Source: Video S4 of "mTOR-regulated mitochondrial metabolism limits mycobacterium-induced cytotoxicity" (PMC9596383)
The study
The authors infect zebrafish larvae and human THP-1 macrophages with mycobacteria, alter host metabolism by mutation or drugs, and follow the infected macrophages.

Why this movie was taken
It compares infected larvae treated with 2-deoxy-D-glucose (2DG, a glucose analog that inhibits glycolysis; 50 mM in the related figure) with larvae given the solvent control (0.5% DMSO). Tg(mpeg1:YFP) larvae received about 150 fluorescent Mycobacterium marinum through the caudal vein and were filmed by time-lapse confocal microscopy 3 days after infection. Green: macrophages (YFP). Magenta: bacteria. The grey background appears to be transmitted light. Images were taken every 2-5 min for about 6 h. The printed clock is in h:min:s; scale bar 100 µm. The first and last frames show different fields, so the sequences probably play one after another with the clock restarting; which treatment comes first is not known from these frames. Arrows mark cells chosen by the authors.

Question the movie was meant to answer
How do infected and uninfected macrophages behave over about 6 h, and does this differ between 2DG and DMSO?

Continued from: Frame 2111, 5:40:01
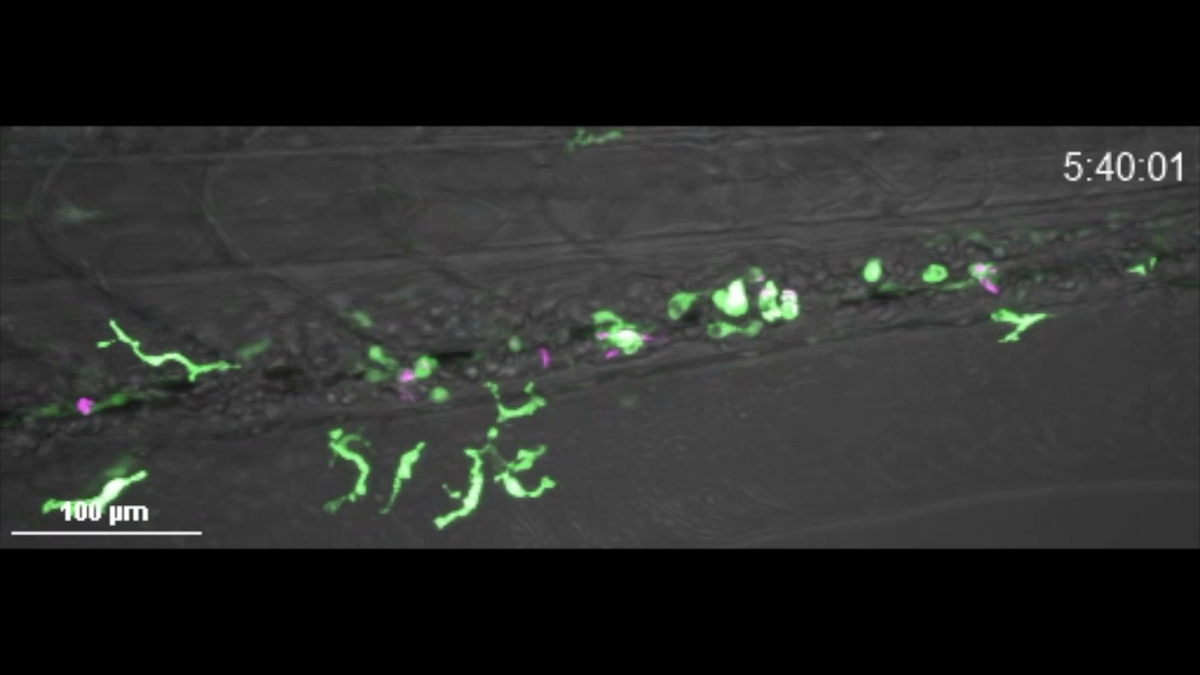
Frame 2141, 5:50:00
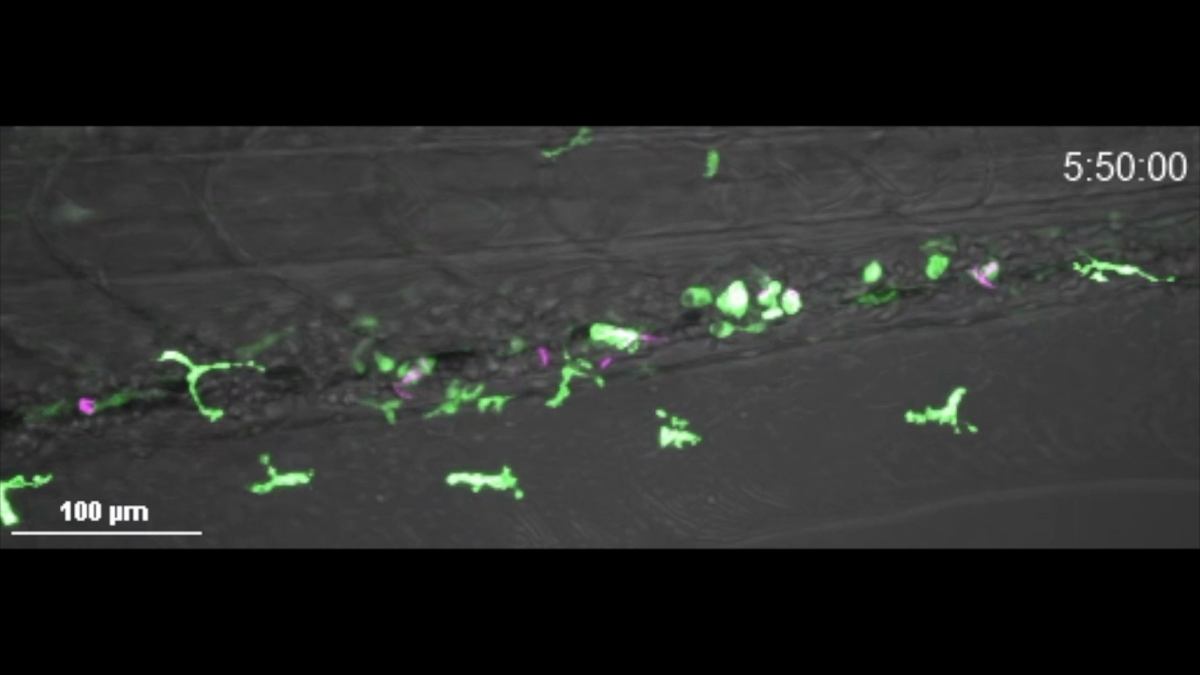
Under 2DG, the host-free bacteria still draw macrophages, but contact remains brief. The macrophage at the vessel's ventral edge sends up a thin arm that reaches the bare crescent by about 5:46. It pulls away by 5:48 and settles near the bacterial piece beneath the elongated patch, leaving the crescent in place. That piece stays exposed, weakening my idea that it was being drawn into the group.

Where the third arrowed host was lost, neighbouring macrophages lengthen and arch over the bacteria, with partial overlap by 5:50. Fin macrophages join into a chain near 5:46, and some spread along the vessel edge just beneath, consistent with recruitment by bacterial or damage signals; uptake is not established.

The V-shaped clump, by contrast, stays partly within its YFP-positive host. A branched macrophage reaches close to it at 5:42, then moves about 60 µm into the fin, apparently without bacteria. What appears to be another covers about 80 µm in ten minutes (8 µm/min), so glycolytic block has not exhausted the energy for migration. No new host death is clear.

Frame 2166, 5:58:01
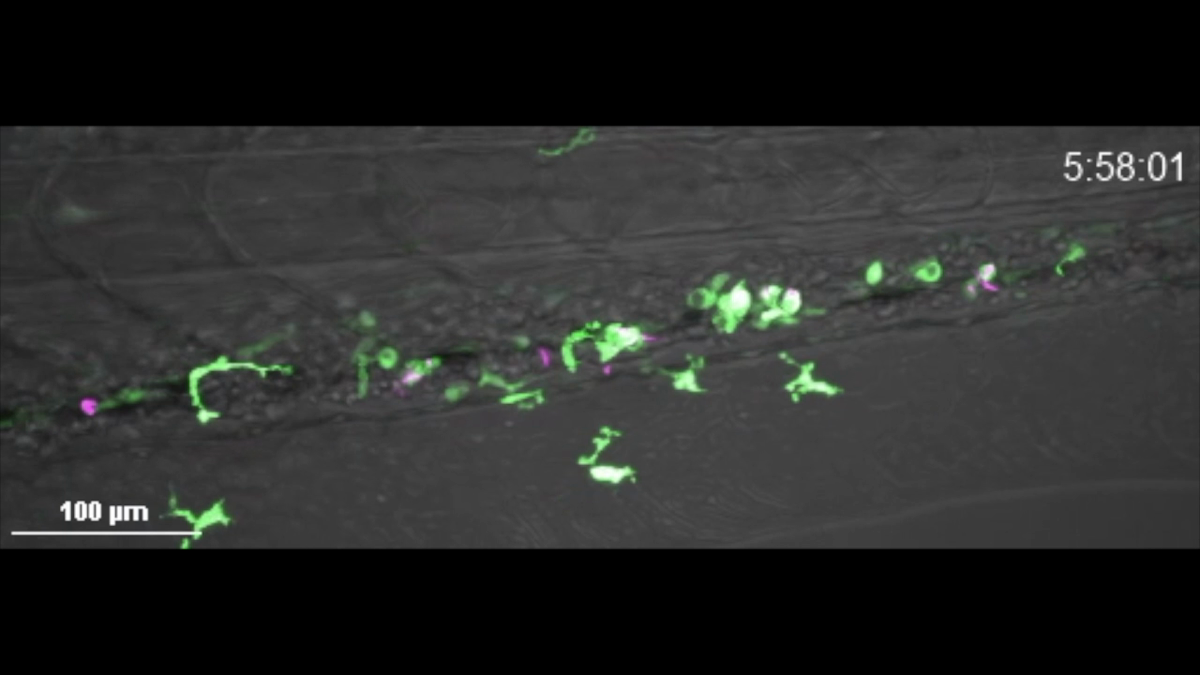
Under 2DG, bacteria-free macrophages still gather at infected tissue. One that lay over the muscle at 5:50 appears to cross about 60 µm to the large cluster by 5:56 (around 10 µm/min) and merges with its YFP signal, consistent with recruitment from outside the vessel. The macrophage at the vessel's ventral edge keeps an arm near the bacterial piece until about 5:56. It then arches up against the elongated-patch group, leaving the piece behind, so again contact has not led to uptake.

Two fin macrophages travel about 65-70 µm each in opposite directions (8-9 µm/min), so other fuels, probably mitochondrial, together with any remaining glycolysis, still power migration. The V-shaped clump remains partly inside the macrophage that took it up, but the crescent and strip-end clump stay bare.

No new death is clear. Over six hours, several infected hosts were probably lost here, some with blebbing or within one two-minute step. Under DMSO only one rounded host lost its bacteria's YFP cover, more gradually. This fits selective vulnerability of infected macrophages, though with only one field per treatment.

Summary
Macrophages patrol the larval tail by remodelling actin-driven branches, and some carry *M. marinum*, which can survive inside them.

Under DMSO, two infected foci persisted as YFP-positive cores while bacteria-free macrophages came and went. What is probably one infected macrophage carried its bacteria from the fin to the strip by 1:06, entered it at 1:50, came out again at 2:50 and was still changing shape at 5:58.

Under 2DG, an infected macrophage lost its YFP between 0:56 and 0:58. A second, round since about 0:48, blebbed from 2:16 and left bare bacteria by 2:26. Similar probable losses followed at 2:58-3:04, 4:30-4:32 and 5:36-5:38, and possibly at 3:44-3:52. Neighbouring YFP stayed sharp, favouring host breakdown. Bacteria-free macrophages crawled throughout. They took up one exposed clump at 4:02, after about an hour and a half, but mostly touched the others and left.

Blocking glycolysis probably reduces the pyruvate reaching mitochondria. In other zebrafish work, impaired glycolytic fuelling of mitochondria sensitised infected macrophages to bacterially induced mitochondrial damage and apoptosis (PMC12893048). The movie shows neither metabolism nor the type of death.

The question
Partly. Under both treatments, bacteria-free macrophages stayed branched and motile, and some infected macrophages moved and changed shape. The difference lay in infected-cell survival: about five hosts were probably lost under 2DG, most convincingly at 0:56-0:58 and 2:16-2:26. Under DMSO, one rounded host's YFP left its bacteria between 2:06 and 2:16. It extended an arm first, so it may have moved away rather than died.

Among the frames above, bare bacteria at 3:30 and 5:58 under 2DG support this, but only the intervening frames show the losses. Bacteria also became bare under DMSO when overlying cells moved, so exposure alone is not proof. The movie shows one field per treatment, without a death marker or an uninfected larva given 2DG. It suggests selective vulnerability but cannot establish its frequency or cause.

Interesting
1. Exposed bacteria were taken up slowly or not at all. One clump stayed bare from 2:26 to about 4:02 before a macrophage wrapped it; others were touched and left (5:10-5:14, 5:16-5:22, 5:46-5:48). In untreated larvae elsewhere, dying infected macrophages were engulfed about 15 minutes after caspase activation (PMC12893048). Deaths may outpace clearance, clumps may be too large, or 2DG may slow uptake. Confidence is moderate for the delay, low for cause. A caspase reporter with three-dimensional imaging would test this.

2. Migration looked equally fast under both treatments when compared at equal two-minute intervals: the fastest tenth of fin steps reached about 7 µm/min with DMSO and 8 µm/min late under 2DG. Infected hosts failed while neighbours crawled normally, so energy for movement was probably not limiting. Confidence is low to moderate, with few cells. Tracking in many larvae with mitochondrial inhibition would test the fuel.

3. Ring-shaped macrophages changed shape while keeping a dark interior spot, as in the one followed from 5:06 past 5:18. They may hold vacuoles or unlabelled cargo. Confidence is moderate that rings need not mark death, low about their contents. Lysosome, membrane and death dyes would distinguish these.

